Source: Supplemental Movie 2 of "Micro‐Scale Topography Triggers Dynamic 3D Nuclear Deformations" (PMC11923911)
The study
The authors culture adherent cells, mainly human endothelial cells (HUVECs) and human myoblasts (muscle precursor cells), on fibronectin-coated PDMS microgrooves, idealised mimics of the anisotropic topography of the basement membrane, and ask how the substrate affects the shape, position and mechanics of the nucleus.

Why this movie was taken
It is part of the live-imaging description of nuclei on grooves over time. According to its caption it shows immortalised human myoblasts; a companion movie shows HUVECs, and the file numbering leaves a little doubt about which of the two this is. No drug treatment is mentioned. Single panel, one channel: Hoechst (blue) marks nuclear DNA. Cell bodies and grooves are not stained. The grooves run vertically in the image; groove width, spacing and depth are each 5 µm. One frame every 15 min, with a printed clock from 00:00 to 08:30 h:min (35 frames). Scale bar 20 µm.

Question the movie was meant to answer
Do the shape and position of nuclei on the grooves change over hours, and if so, how and in which directions relative to the grooves?

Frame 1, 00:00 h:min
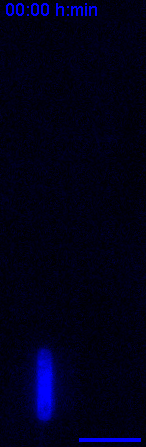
The nucleus of an adherent cell, probably a myoblast, is lying inside a groove and has taken on its shape. Hoechst-labelled DNA forms a straight-sided rod about 23 µm long and 5 µm wide, aligned with the grooves and matching the width of one channel. Its flat, parallel flanks suggest contact with both walls, although the unstained walls cannot be seen.

A nucleus is a stiff, viscoelastic body: chromatin and the lamina resist deformation, while LINC complexes couple the envelope to actin, intermediate filaments and microtubule motors. On flat substrates, actin over the nucleus typically flattens it into a broad ellipse. On grooves, cells usually elongate along the axis, and adhesions and actomyosin on the ridges and walls could push or pull the nucleus down between them. Which of these forces acts here cannot be read from DNA alone.

The signal is weaker toward one end of the rod, so that end probably holds a thinner layer of chromatin or sits at a different height from the focal plane. The movie will test whether this confined state is stable, or whether the nucleus slides along its groove, climbs out and spreads over the ridges, or crosses into another groove.

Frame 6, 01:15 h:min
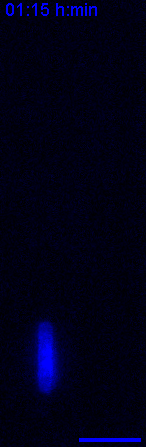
The nucleus is sliding along its groove without leaving it, leading with the end that was dimmer at the start. It has travelled about 9 µm in 75 min, fastest in the first half hour (about 9 µm/h) and nearer 5–6 µm/h since. Both ends advance together, so the rod keeps its length of about 23 µm and its width of about 5 µm: this is transport of the whole nucleus, not stretching from one end. The walls evidently block sideways spreading but allow axial movement.

The nucleus is probably being carried as the cell migrates along the groove, pulled by actomyosin or microtubule motors through LINC complexes, or pushed by contraction behind it. Repositioning inside a stationary cell would look the same here.

The trailing end has also dimmed, leaving the strongest Hoechst signal mid-nucleus. A faint haze flanks the trailing half on one side, perhaps nuclear material at another height, but the evidence is too weak to call this climbing out.

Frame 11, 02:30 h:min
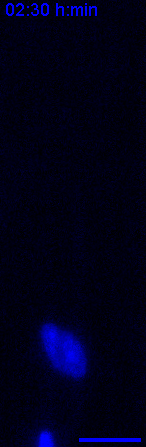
The nucleus is climbing out of its groove sideways and spreading over the neighbouring ridge, while its axial transport stalls after less than 2 µm. Its trailing half bulges to one side from about 01:45 while the leading end stays channel-wide. The last 15 min bring the fastest change: both ends draw in by about 2.5 µm and the rod becomes an oblique oval, about 20 by 11 µm, tilted nearly 40° from the groove axis. The faint haze at 01:15 was therefore probably the start of this exit.

Peak Hoechst signal falls as the outline broadens, but the total signal does not, so the same DNA is being redistributed from a deep, narrow column into a shallower, wider one. Two brighter bands flank a dimmer one, perhaps thicker chromatin on either side of the ridge, with one part already in the next groove.

That groove seems to have been occupied in advance. A very faint streak runs along it ahead of the nucleus from about 01:30 and strengthens by 02:30, while the nucleus's own groove shows none ahead. It is probably cytoplasm of this cell's leading process, which would bias pulling toward the new groove, although a neighbouring cell could also leave it.

A second, bright, groove-wide nucleus has entered behind, apparently in the same groove. Crowding by its cell might contribute, but the bulging began before this nucleus appeared.

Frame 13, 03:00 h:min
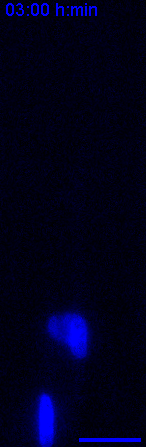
The nucleus is crossing the ridge and settling into the neighbouring groove. Its chromatin shifts into a bright, roughly 6 µm-wide band about 10 µm (one groove period) to the side of the second nucleus, while a dimmer lobe lags over the ridge and the edge of the old groove. The advancing flank has become straight and nearly stopped, probably against the far wall, while the lagging flank follows by 2–3 µm. Brightening there suggests a deeper column of DNA as the nucleus sinks, although a focus change could contribute.

Elastic recoil alone would not carry the nucleus into a new channel, so lateral cytoskeletal pulling becomes more likely. The faint streak in the destination groove supports this: it is now clearest and reaches some tens of micrometres ahead of the nucleus, as expected if the cell already has a process there and the nucleus is following it. Axial movement has also resumed: the rear advances about 6 µm and the front 3–4 µm, shortening the nucleus to about 15 µm.

The second nucleus stays groove-wide and speeds along the old groove at about 24 µm/h. Its approach makes crowding plausible, but the nuclei remain about 11 µm apart and the outlines of their cells cannot be traced.

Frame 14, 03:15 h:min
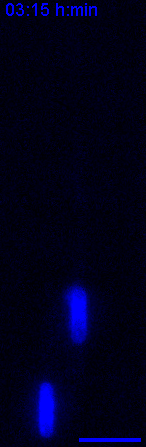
The nucleus has almost completed its crossing and is becoming a groove-confined rod again, one channel over from where it started. The lobe lagging over the ridge has been drawn in by about 7 µm in 15 min, leaving only a faint shoulder at the leading end, while the opposite flank has not moved. That fits a nucleus sinking against a far wall that stops it. Stronger Hoechst signal along the narrower body suggests chromatin packed into a deeper column.

As it narrows to 6–7 µm, the nucleus lengthens from about 15 to 19 µm, the front advancing roughly 9 µm and the rear 4–5 µm. Lateral squeezing probably redirects nuclear volume along the groove, but the rear's advance shows that the whole nucleus is also being transported. Its centre moves forward at about 26 µm/h, much faster than before the crossing. Cytoskeletal pulling is the likely drive. In tumour cells leaving tight pores, nuclear speed peaks likewise coincide with recovery of nuclear shape, attributed to recoil (PMC6627020). Here the nucleus re-enters confinement, so elastic release cannot simply be assumed. The return toward a rod shows that a large deformation can be undone, though the new walls may be doing the reshaping.

The second nucleus stays rod-shaped in the old groove, slowing to about 15 µm/h; it remains about 12 µm behind along the axis.

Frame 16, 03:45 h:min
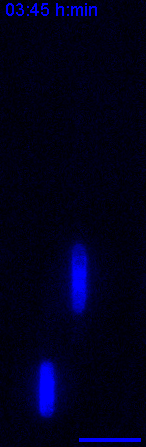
The nucleus finishes fitting itself into its new groove, then travels along it as a rod of constant shape. The last shoulder over the ridge is gone by 03:30, which ends the crossing. In that step the front advances about 9–10 µm and the rear about 6 µm, so the nucleus lengthens from 19 to nearly 23 µm as it narrows to 5 µm. Its centre moves at about 29 µm/h, the fastest so far, so transport peaks just as the rod re-forms. Over the next 15 min both ends move a little under 4 µm: elongation has stopped and pure transport remains, at about 15 µm/h, still faster than before the crossing.

The nucleus has thus regained nearly its starting dimensions, which suggests that groove width and nuclear volume set its confined shape, with little lasting deformation. Hoechst signal stays strongest mid-nucleus and weaker at both ends, probably because the ends are thinner or less deeply seated. The faint streak still runs ahead along this groove, so the nucleus now moves in line with what is probably its cell's leading process.

The second nucleus keeps its shape and advances at 12–15 µm/h. The axial gap widens from about 12 to 14–15 µm, so its approach is unlikely to be driving the first nucleus now; cytoskeletal transport within each migrating cell is more plausible.

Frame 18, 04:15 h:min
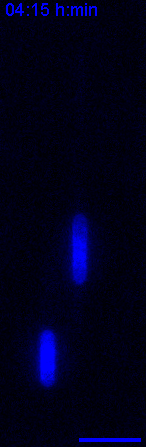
Both nuclei keep sliding along their separate grooves without changing shape, so confinement still allows axial transport while limiting sideways movement. The first nucleus stays about 23 µm long and 5 µm wide, the second about 18 µm by 5 µm. Front and rear advance equally in each, so nothing suggests stretching.

The two now move almost in step: each covers about 5–6 µm in the first 15 min and 4–4.5 µm in the next (roughly 21–22, then 16–18 µm/h), and the gap between them changes by only about 1 µm. Their cells may be migrating as a mechanically linked pair. They could even share one cell, which DNA staining cannot exclude. However, with no fixed landmark visible, stage drift could add a common component, so these speeds are less secure than the unchanged shapes.

The first nucleus dims by only about 5% while the second does not, and its chromatin pattern is unchanged: a dim leading third, a bright middle and a weaker rear. So small a change could be a slight shift in height or focus and does not show chromatin moving within it; nothing spreads over a ridge.

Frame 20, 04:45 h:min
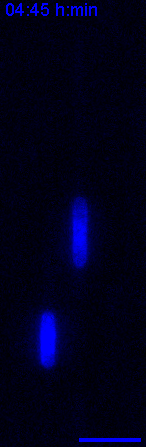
Both nuclei keep travelling along their separate grooves, but more slowly, and they slow together. The first covers about 2.7 then 2.9 µm per 15 min and the second about 3 then 3.2 µm, or roughly 11–13 µm/h, compared with 16–22 µm/h in the previous half hour. Front and rear still advance equally. The lengths stay near 23 and 18 µm and both widths near 5 µm, so the change of speed brings no visible stretching or compression along the groove.

A shared slowdown fits two mechanically coupled cells, or nuclei sharing one cytoplasm, but stage drift could also produce it. The second nucleus gains on the first by a little under 1 µm, which drift common to both cannot explain, though that is close to the measurement limit.

In the first nucleus, the leading third stays dimmer without widening. Its chromatin is probably thinner or higher there, but 30 more minutes of this have not led to a climb over the ridge, so dimming alone does not predict exit.

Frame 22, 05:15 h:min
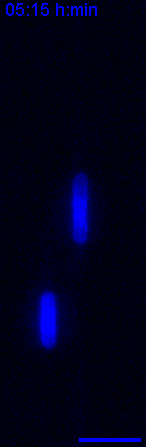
Both nuclei keep moving along their separate grooves as rigid-looking rods, first speeding up together and then slipping out of step. Each covers about 4 µm by 05:00 (roughly 16 µm/h, up from 11–13). Over the next 15 min the first covers about 3.5 µm and the second only about 2.5 µm, so the gap between them grows from about 14 to 15 µm, undoing the small gain seen earlier. Drift shared by both cannot produce that difference, so at least part of the transport is specific to each nucleus. Loosely coupled neighbouring cells, or nuclei pulled separately within one cytoplasm, would both fit; a rigid link would not.

Lengths stay near 23 and 18 µm and widths near 5 µm, so the wall-confined shape tolerates these changes in force. The first nucleus also carries its internal pattern along unchanged, dim in the leading third and bright in the middle. Its chromatin is therefore not visibly rearranged by transport, and nothing widens over the ridge.

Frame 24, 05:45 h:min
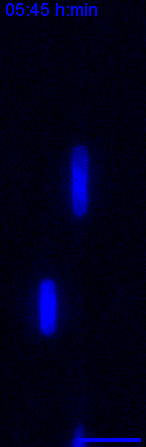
The first nucleus is pulling away from the second, so the two are now clearly transported at different rates. The first covers about 4.5 µm in each 15 min (about 18 µm/h), while the second slows to about 2 µm (about 8 µm/h), widening the gap from about 15 to 20 µm. This sustained divergence weakens the idea of a mechanically linked pair; separately migrating cells fit better, although independent movement within one elongated cell remains possible.

Both rods keep their lengths near 23 and 18 µm and widths near 5 µm, so a twofold difference in speed leaves their confined shapes unchanged. Chromatin signal along the first nucleus also keeps the same pattern, so faster transport does not visibly rearrange it.

A third nucleus enters from behind, its first trace at 05:30, apparently in the first nucleus's groove. Its dim, tapered tip may be a thinner or higher leading end, but the overlapping scale bar and cropped body leave its shape uncertain.

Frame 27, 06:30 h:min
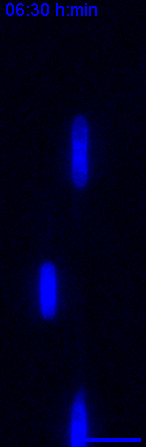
The third nucleus is now clearly travelling along the first one's groove, led by a tapered end rather than a blunt one. Its tip advances about 12 µm in 45 min, slowing slightly from about 17 to 14 µm/h, while the body behind it fills the channel at about 5 µm. The taper has lasted 45 min over a bright body, so it is a real feature of this nucleus. It probably reflects a front drawn forward by the cytoskeleton, or one that is thinner or sits higher; its rear is still out of view.

The first nucleus eases to about 13 µm/h and the second moves at about 7 µm/h, picking up slightly at the end. Their gap grows from 20 to 24 µm, while the third closes on the second from behind in the adjacent groove. Three nuclei moving one way at different rates favours separate cell-driven transport, though drift could add a common part. The first two keep their lengths and widths.

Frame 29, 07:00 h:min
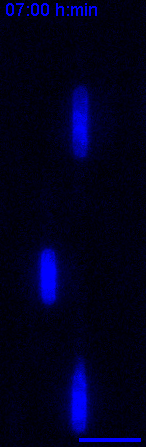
The third nucleus has now come fully into view and proves to be polarised front to rear: about 24 µm long, with a tapered, dim leading third, a bright channel-wide body and a blunt rear. A passive rod shaped only by the walls should be similar at both ends, so the taper probably reflects forward cytoskeletal pulling through the envelope. A front sitting higher or thinner in the groove could look alike. The taper persists as its tip speeds up from about 14 to 20 µm/h.

The first nucleus also accelerates, from about 13 to 18–20 µm/h, yet keeps blunt ends and its 23 by 5 µm shape, so fast transport alone does not produce a taper. The second nucleus, in the adjacent groove, covers only about 4.5 µm in 30 min, slowing slightly in the second half. The first therefore draws away from it (gap about 24 to 29 µm) while the third closes from about 23 to 17 µm. These differences cannot be shared drift and strengthen the case for independently migrating cells.

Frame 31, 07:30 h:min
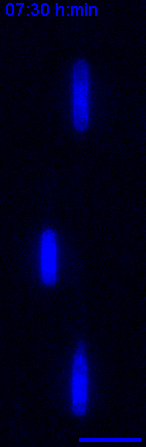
The three nuclei keep moving the same way along their grooves, but their speeds change independently. The first slows from about 20 to 13–14 µm/h, while the second speeds up from about 9 to 15 µm/h. Opposite changes in the same 15 min cannot come from shared drift and fit separately regulated motors or adhesions. The second was therefore in a slow phase, not stalling: its gap to the first stops growing at about 31–32 µm. The first two rods keep their lengths and 5 µm widths.

The third nucleus drops from about 20 to 12 µm/h yet stays pointed and about 24 µm long, so its taper does not depend on fast transport. The front keeps the same profile, widening over about 6 µm behind the tip to the full channel width, with the same dim-to-bright pattern along the body. A shape this steady looks like a set property of the nucleus or its seating in the groove. It fits constant cytoskeletal pulling at the tip, or a front that is thinner or sits higher; a pull that fluctuated strongly should have altered it. The third no longer closes on the second, holding about 17–18 µm behind.

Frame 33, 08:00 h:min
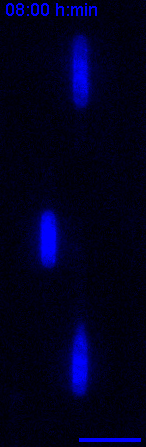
All three nuclei keep sliding the same way along their grooves, now at nearly matched speeds. The first moves at about 14 then 17 µm/h, the second at a steady 12 µm/h, and the third at 12–13 µm/h. The gap from first to second grows only from about 31 to 33 µm, and the third stays about 18 µm behind the second. Such similar motion adds little evidence for independent transport and could include shared drift; that case rests on the earlier divergences.

The first two rods keep their lengths (about 23 and 18 µm) and 5 µm widths, so wall confinement still holds their shape.

The third nucleus keeps its tapered, dim front and its bright body, and its length varies by no more than about half a micrometre. The lasting taper still fits sustained pulling at the front, though a thinner or higher front remains possible; nothing in this interval separates them.

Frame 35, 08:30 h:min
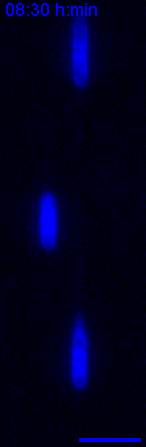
The third nucleus almost stops and falls behind, while the first two keep sliding. By 08:15 its tip has advanced only about 1 µm and its rear about 0.5 µm; both ends then resume together at about 6 µm/h. Its length stays within about half a micrometre of its earlier values, so the pause brings no clear stretching. The tapered front also persists, so it depends neither on speed nor on a front that keeps advancing while the rear drags. A steady tip pull, or a thinner or higher front, both remain possible.

The first nucleus continues at about 12 µm/h and the second at about 11–12 µm/h, both still 5 µm wide, though the clock now hides the first one's front. The third's near-stationary interval argues against shared drift explaining their motion here, and its distance behind the second grows from about 18 to 21 µm.

Over 8.5 h, nuclei mostly move axially, one way, in groove-fitted shapes; one sideways crossing brings a large deformation that is undone within an hour. The walls thus guide nuclei without trapping them, while the forces responsible remain unseen.

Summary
The grooves act as tracks that mould nuclei and guide their transport. The first nucleus starts as a rod about 23 by 5 µm, seated in one groove, and slides along it. From 01:45 it bulges sideways, and by 02:30 it is a dimmer, oblique oval of about 20 by 11 µm over the ridge, with its total DNA signal undiminished. A very faint streak, probably the cell's leading process, already runs along the neighbouring groove before the nucleus moves into it. The nucleus settles there from 03:00 and is a full rod again by 03:30. It moves fastest, at about 26–29 µm/h, while the rod re-forms (03:00–03:30), then at roughly 11–22 µm/h, for a total advance of about 107 µm in 8.5 h.

A second nucleus, visible from 02:30, stays about 18 by 5 µm and confined to one groove. A third, first glimpsed at 05:30, follows in the first one's new groove with a steady tapered front. All move the same way, but their speeds diverge, especially at 05:15–07:30 and when the third nearly stops at 08:15, so shared drift cannot explain everything. Transport is probably driven by actomyosin or microtubule motors through LINC complexes as cells migrate, but no cytoskeleton or membrane is labelled.

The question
Yes: nuclear position and shape both change. Movement is mainly parallel to the grooves and persistent (compare 00:00, 04:45 and 08:30). Perpendicular movement is rare: one nucleus crosses one groove period, about 10 µm, with clear deformation at 02:30–03:15 and recovery of its rod shape by 03:30. Otherwise widths stay near 5–6 µm, and the rods keep even their internal DNA pattern as their speeds vary.

The movie answers clearly for these nuclei, but only partly in general. It shows three nuclei, one crossing and no flat control. It gives no direct measure of depth, so sinking and rising are inferred from width and brightness, and it cannot identify the forces. In the companion HUVEC movies nuclei spread over ridges and change grooves more often, and one with a membrane dye shows a nucleus switching grooves inside a cell that spans several. Crossing therefore need not mean that the whole cell changes track. Whether the cells here are myoblasts or HUVECs remains slightly uncertain.

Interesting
1. *A process may choose the groove before the nucleus.* The faint streak lies in the destination groove from about 01:30 and not ahead of the nucleus in its own groove. I am fairly confident of the streak at 02:30–03:00, less so earlier, and unsure that it belongs to the same cell. Test with a membrane dye and actin imaging, asking whether the dominant protrusion predicts the next groove, and with nesprin or SUN disruption.

2. *Shape recovery and a burst of speed after crossing.* The first nucleus regains nearly its original dimensions, and speed peaks as it does. In tumour cells leaving pores, nuclear shape recovery accompanies speed peaks (PMC6627020). I am confident of the shape and timing, but not that the recovery is elastic, because the second groove could simply remould it. Test with 3D imaging of volume and lamin A/C depletion, or release onto a flat area.

3. *A lasting front-rear taper.* The third nucleus keeps a dim, narrow front from 05:45 through fast, slow and nearly stationary phases, while the equally fast first nucleus stays blunt. Local forward pulling could cause this; a higher or thinner front could too. High confidence in the taper, low in its cause. Test with confocal stacks and with actin and microtubule imaging.

4. *One direction, separate speeds.* Three nuclei share a direction although symmetric grooves allow both, and in a companion HUVEC movie nuclei pass in opposite directions. HUVEC monolayers on grooves form antiparallel streams 100 µm or more wide (PMC9120158), wider than this roughly 47 µm field, so one stream, contact between neighbours or chance would all fit; drift may contribute. Low confidence with three nuclei. Test with fiducial beads, wider fields and sparse cultures.

